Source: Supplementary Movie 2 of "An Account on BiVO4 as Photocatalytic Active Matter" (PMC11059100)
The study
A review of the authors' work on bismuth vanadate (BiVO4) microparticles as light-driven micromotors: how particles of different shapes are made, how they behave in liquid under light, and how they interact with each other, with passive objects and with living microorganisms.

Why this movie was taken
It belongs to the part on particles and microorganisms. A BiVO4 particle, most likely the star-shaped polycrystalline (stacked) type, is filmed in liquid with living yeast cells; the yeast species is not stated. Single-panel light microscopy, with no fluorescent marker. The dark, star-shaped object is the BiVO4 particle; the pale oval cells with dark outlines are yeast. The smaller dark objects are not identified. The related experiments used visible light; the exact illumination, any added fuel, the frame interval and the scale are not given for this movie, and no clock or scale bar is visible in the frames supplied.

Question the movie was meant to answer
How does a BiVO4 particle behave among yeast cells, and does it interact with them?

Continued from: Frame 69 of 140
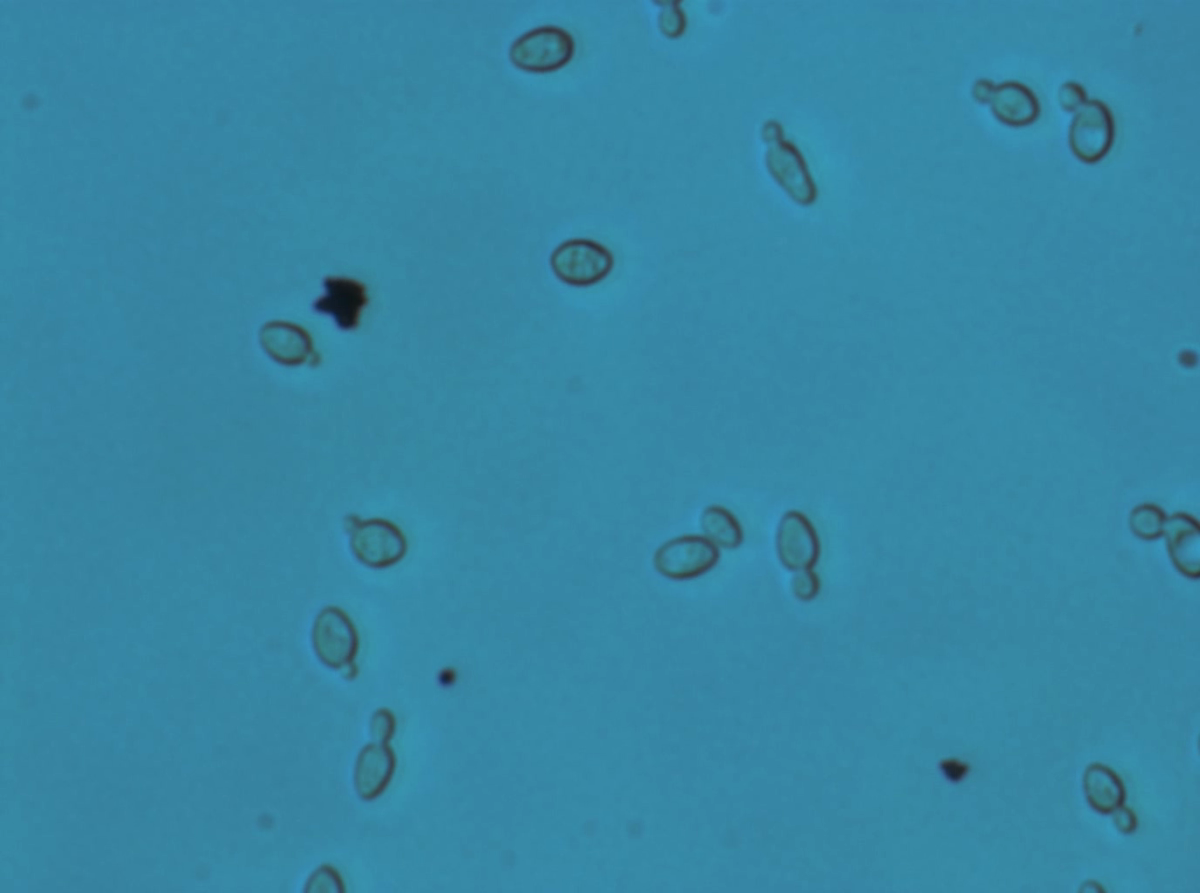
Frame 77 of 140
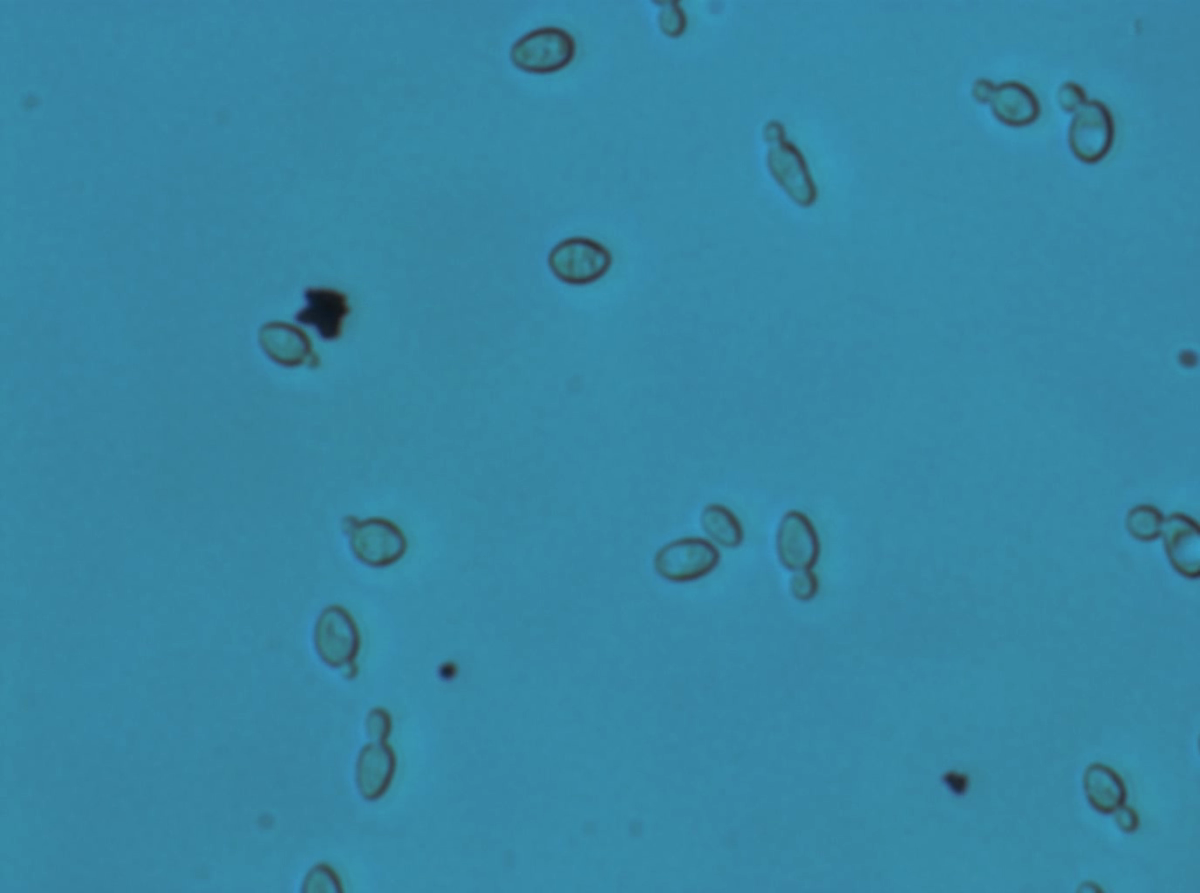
The BiVO4 star has brought one arm to the flank of the small-budded yeast, so the pair is now at or just short of contact. It keeps propelling itself, covering about 0.4 of its width with only a slight turn. It moves faster in the second half of the interval, but no faster than at its quickest when far from any cell, so the speed-up is not clear evidence of attraction; the absence of slowing shows that repulsion and hydrodynamic resistance have not yet stopped it. It holds the heading it had just turned onto, so a collision along that course is the simplest explanation.

The yeast has barely moved, no more than distant cells, so no appreciable push has been passed to it. A thin fluid film may still separate the two, or they may sit at slightly different heights; close outlines do not prove adhesion. Its outline and bud look unchanged.

The elongated dark object shifts about half its length, mostly early, at a large angle to the star's path, while the round speck moves slightly away from the star's direction. That again argues against shared flow. The elongated object's continued run fits weak activity, the speck's small shift thermal motion.

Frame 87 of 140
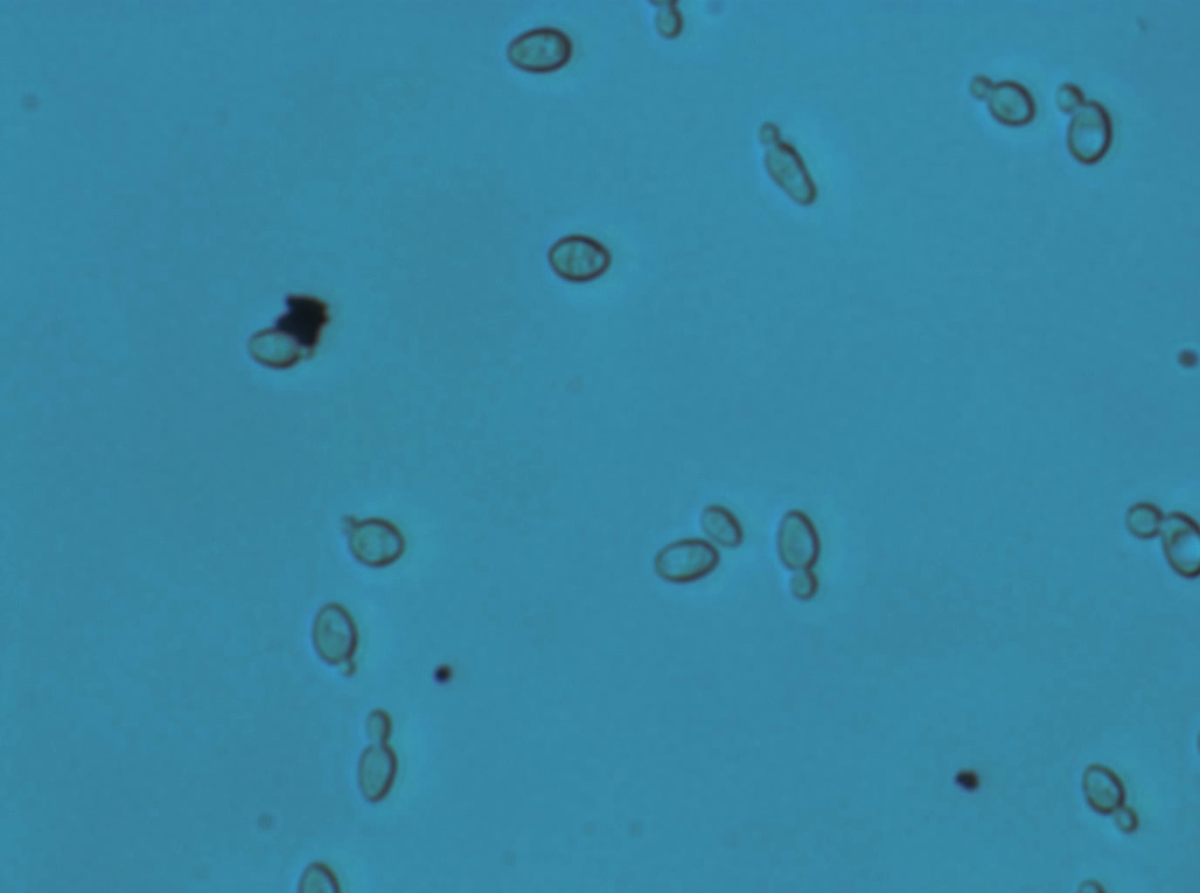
The BiVO4 star now acts mechanically on the small-budded yeast. Once the outlines meet, early in the interval, the mother cell begins to shift along the same general direction and moves by about a fifth of the star's width, several times farther than distant yeast drift. The mother also pivots by roughly 20 degrees, progressively and mostly after contact, swinging its bud toward the star. The star covers another 0.4 of its width but slows by about a third once it meets the cell, as expected if it now bears the cell's drag. An off-centre push through contact or a thin fluid film could cause these movements, although local flow or attraction could also draw the bud inward.

The cell does not move as far as the star, so the outlines come to overlap and the pair is not yet travelling as a unit. The particle and cell probably lie at slightly different heights, one riding partly over the other. Adhesion therefore remains unproven.

The visible yeast outline stays intact and bulges nowhere, as expected of a stiff wall turned as a whole; part of the flank is now hidden. The elongated dark object drifts opposite to the star, again arguing against bulk flow.

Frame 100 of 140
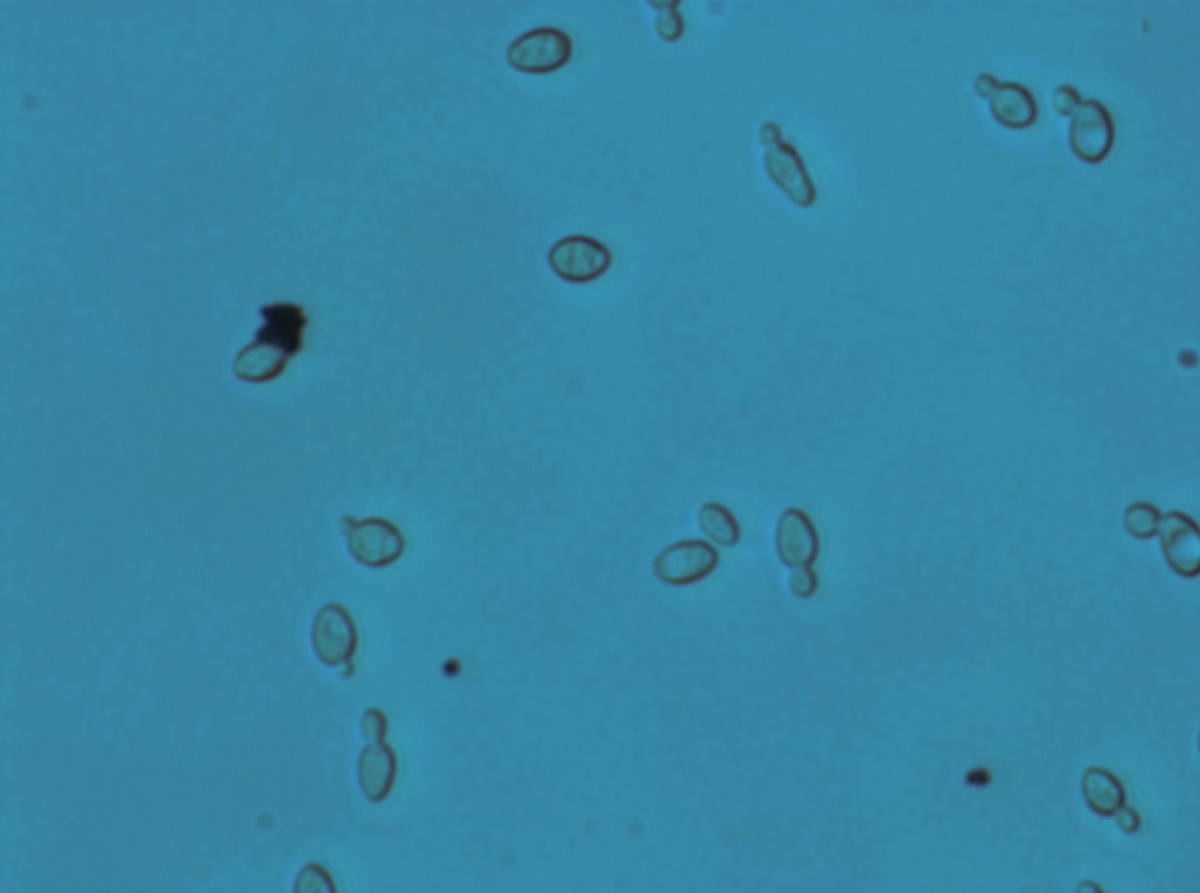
The BiVO4 star is now carrying the small-budded yeast with it, so they have begun to move as a loose pair. The mother cell travels about as far as the star, nearly half a star width and much more than the distant yeast, at a steady rate. The star moves at only about two thirds of its earlier free speed, so the load probably adds appreciable drag.

The cell heads more to the side than the star and pivots by roughly another 20 degrees, bringing its budded pole against the particle, where the bud is largely hidden. The two centres separate slightly, favouring an off-centre push over the inward attraction considered earlier. Weak adhesion could still help, because the pair stays together as it turns; only pulling or a reversal would separate these possibilities.

The round speck and elongated object both drift roughly opposite to the star, so a current is not carrying the pair. The visible yeast wall remains intact, though viability cannot be judged.

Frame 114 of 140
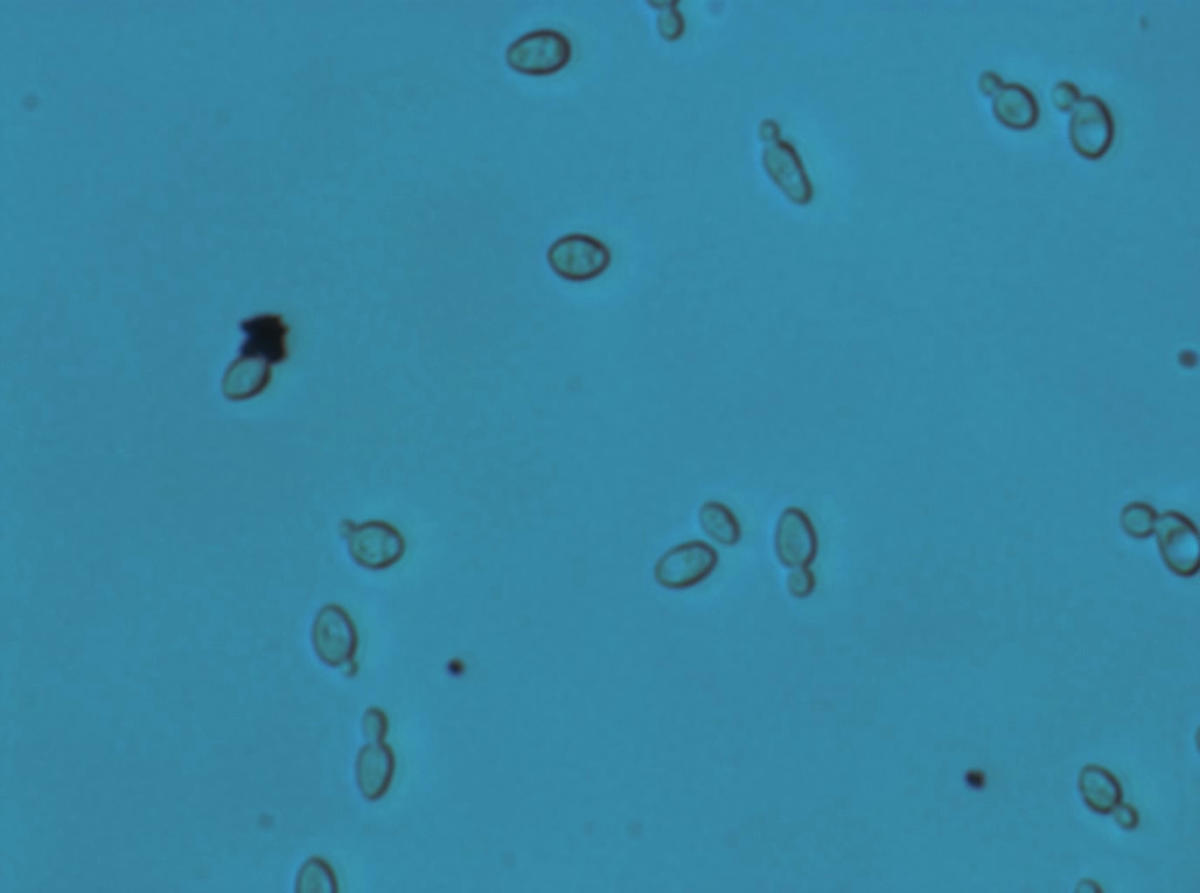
The BiVO4 star keeps transporting the small-budded yeast, and the two now behave more like a linked pair. The mother cell and the star each cover a little over 0.4 of the star's width, while distant yeast only jitter. The cell pivots by about 15 to 20 degrees, and the star turns less in the same sense. The cell remains on the star's leading side, off its direct path, so pushing still explains the transport; weak adhesion or local photochemical flow could help hold the budded pole against the particle. Their centres separate slightly, so they are not yet rigidly bound.

The pair moves at a little over half the free star's speed per frame, and slightly slower than in the previous interval. Extra drag from the cell probably accounts for much of this, though fading thrust could look the same.

The round speck shifts slightly against the pair's motion, and the elongated object turns with little net travel. The carried cell's visible wall stays smooth, with its bud still hidden.

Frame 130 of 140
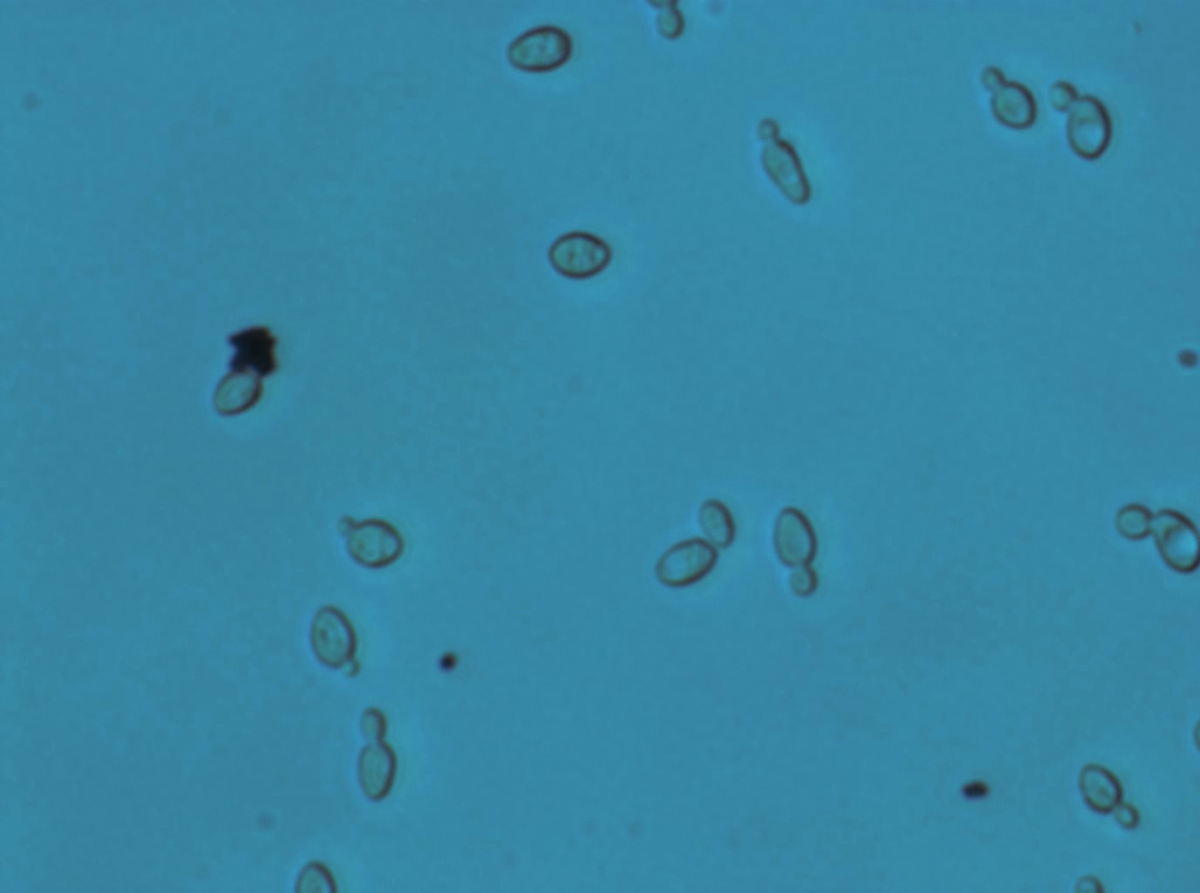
The BiVO4 star and the small-budded yeast now move almost as one body, and then halt together. Each advances by about a third of the star's width along nearly the same path, while the cell keeps its angle and the spacing of their centres barely changes. The sliding and pivoting of earlier intervals have largely stopped, probably because the budded pole has settled in a stable position against the star's irregular arms. Weak adhesion or inward photochemical flow may help, but the yeast still rides on the leading side, so pushing alone could keep them together.

The pair holds about its previous speed for most of the interval and then stops abruptly within its last few frames. Because its geometry hardly changed, the load does not explain the halt. A stop this sudden suggests that the star or cell caught on the floor or that the propulsion switched off, rather than a slow loss of thrust.

The round speck drifts roughly across the pair's path and the distant yeast stay nearly in place, arguing against a current. The carried cell's visible wall remains smooth and undeformed, which does not establish viability.

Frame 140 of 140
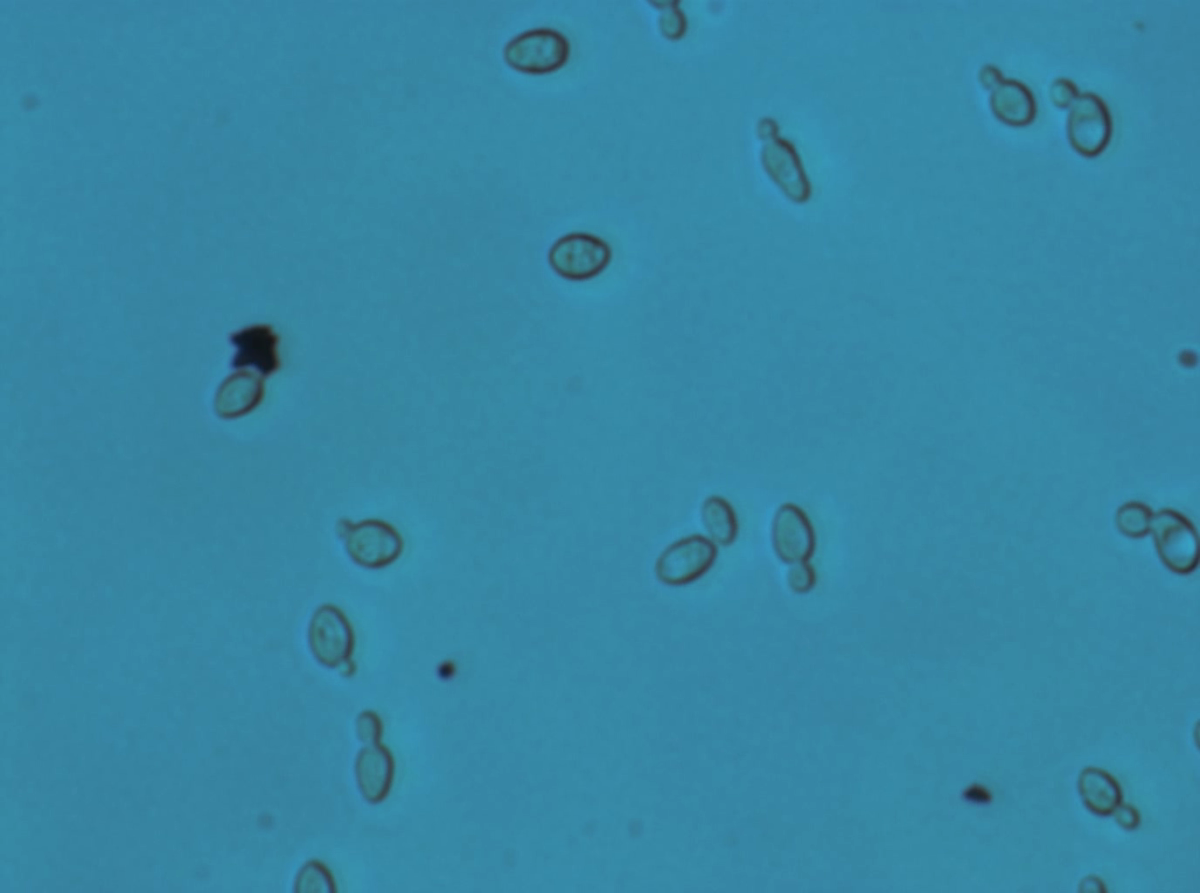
The BiVO4 star and its yeast stay stalled. Over this interval each shifts by less than a tenth of the star's width, no more than distant cells jitter. The round speck still wanders about half its width, so the fluid has not set around everything. The halt came suddenly, so propulsion may have been switched off or the star or cell may have caught on the floor; reactants running low would more likely slow it gradually. The movie cannot separate these, and the view's overall brightness does not change.

The pair stays together but loosens. In the first half of the interval a narrow gap opens at the junction, the dark wall of the yeast's budded pole reappears beside the star, and the spacing then settles. The shift is small but steady, whereas the spacing had hardly changed during the final stretch of transport. That is what would be expected if thrust had been pressing the star against the cell and is now gone. It argues against a rigid bond, although a weak or flexible one could remain, and two stationary bodies need no bond to stay neighbours.

Overall, the star left one yeast behind, ran into another along its curving course and carried it a short way. The carried cell's visible wall remains intact; no budding progress or toxicity can be read from it.

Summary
Budding yeast, which cannot swim, share the liquid with a BiVO4 star that moves by itself, probably by driving fluid unevenly along its reactive surface. From frames 1 to 69 the star travels about three of its own widths while the yeast mostly jitter and share only a slight drift, so bulk flow is not carrying it. Its path curves steadily in one sense: by about 60 degrees up to frame 33, then almost straight, then by another 20 to 30 degrees between frames 60 and 69. The particle's body rotates by nearly the same angles at the same times, so its thrust appears fixed to its body. Its initial heading would have missed the small-budded yeast that it meets around frames 77 to 80. On contact the star slows by about a third and the cell begins to shift and pivot. By frame 100 the two travel together, with the cell on the leading side. Overall the stiff-walled cell is carried a little over one cell length and turned by about 70 degrees, bringing its budded pole against the star. The pair halts abruptly around frame 128, and a narrow gap then opens between them. No cell visibly lyses.

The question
The movie answers it partly. A BiVO4 star moves actively among yeast, leaves one unbudded neighbour behind (frames 1 to 69), then meets, rotates and transports a small-budded cell (frames 80 to 128). Mechanical interaction is well supported by the joint movement and by the slowing at contact. Attraction is unresolved but not needed: most of the turn happened about two or more cell lengths from that cell and matched the star's own rotation. Only the last part of the bend, within a cell length, could involve the cell. Pushing could account for the transport, and the small loosening after the halt fits pushing better than a rigid bond; weak adhesion remains possible. In other work, single-crystal BiVO4 swimmers showed no active motion in the dark or without hydrogen peroxide, and weakly attracted small tracer particles (PMC9403636). With one encounter, no dark control and no viability marker, this movie cannot show light or fuel dependence, selectivity or toxicity.

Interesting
The carried yeast ends with its budded pole against the star. The bud may simply catch on the arms, or its newer wall may stick more readily. Orientation: fairly sure; cause: unsure. Score many contacts with budded and unbudded cells, stain wall mannoprotein and chitin, and reverse the star's motion to test for adhesion.

The small elongated dark object makes persistent runs, farther than the smaller round speck and farther than simple Brownian motion predicts, while changing direction between runs. It may be a small, weakly active BiVO4 fragment. Activity: moderate confidence; identity: unsure. Compare its motion with the light off and identify it by elemental mapping.

An unequal pair of neighbouring yeast stays together while the two cells change angle (frames 1, 69, 140). They could be a mother and daughter still hinged by wall remnants after division, or just adjacent cells. Low confidence; stain the septum with calcofluor, or apply gentle flow or chitinase.

Buds show no measurable growth, including on cells far from the star. The movie may be too short, or the cells may be starved or stressed by light or medium. Low confidence, especially as timing is unknown; record for hours with and without light and particles, using viability and oxidative-stress dyes.

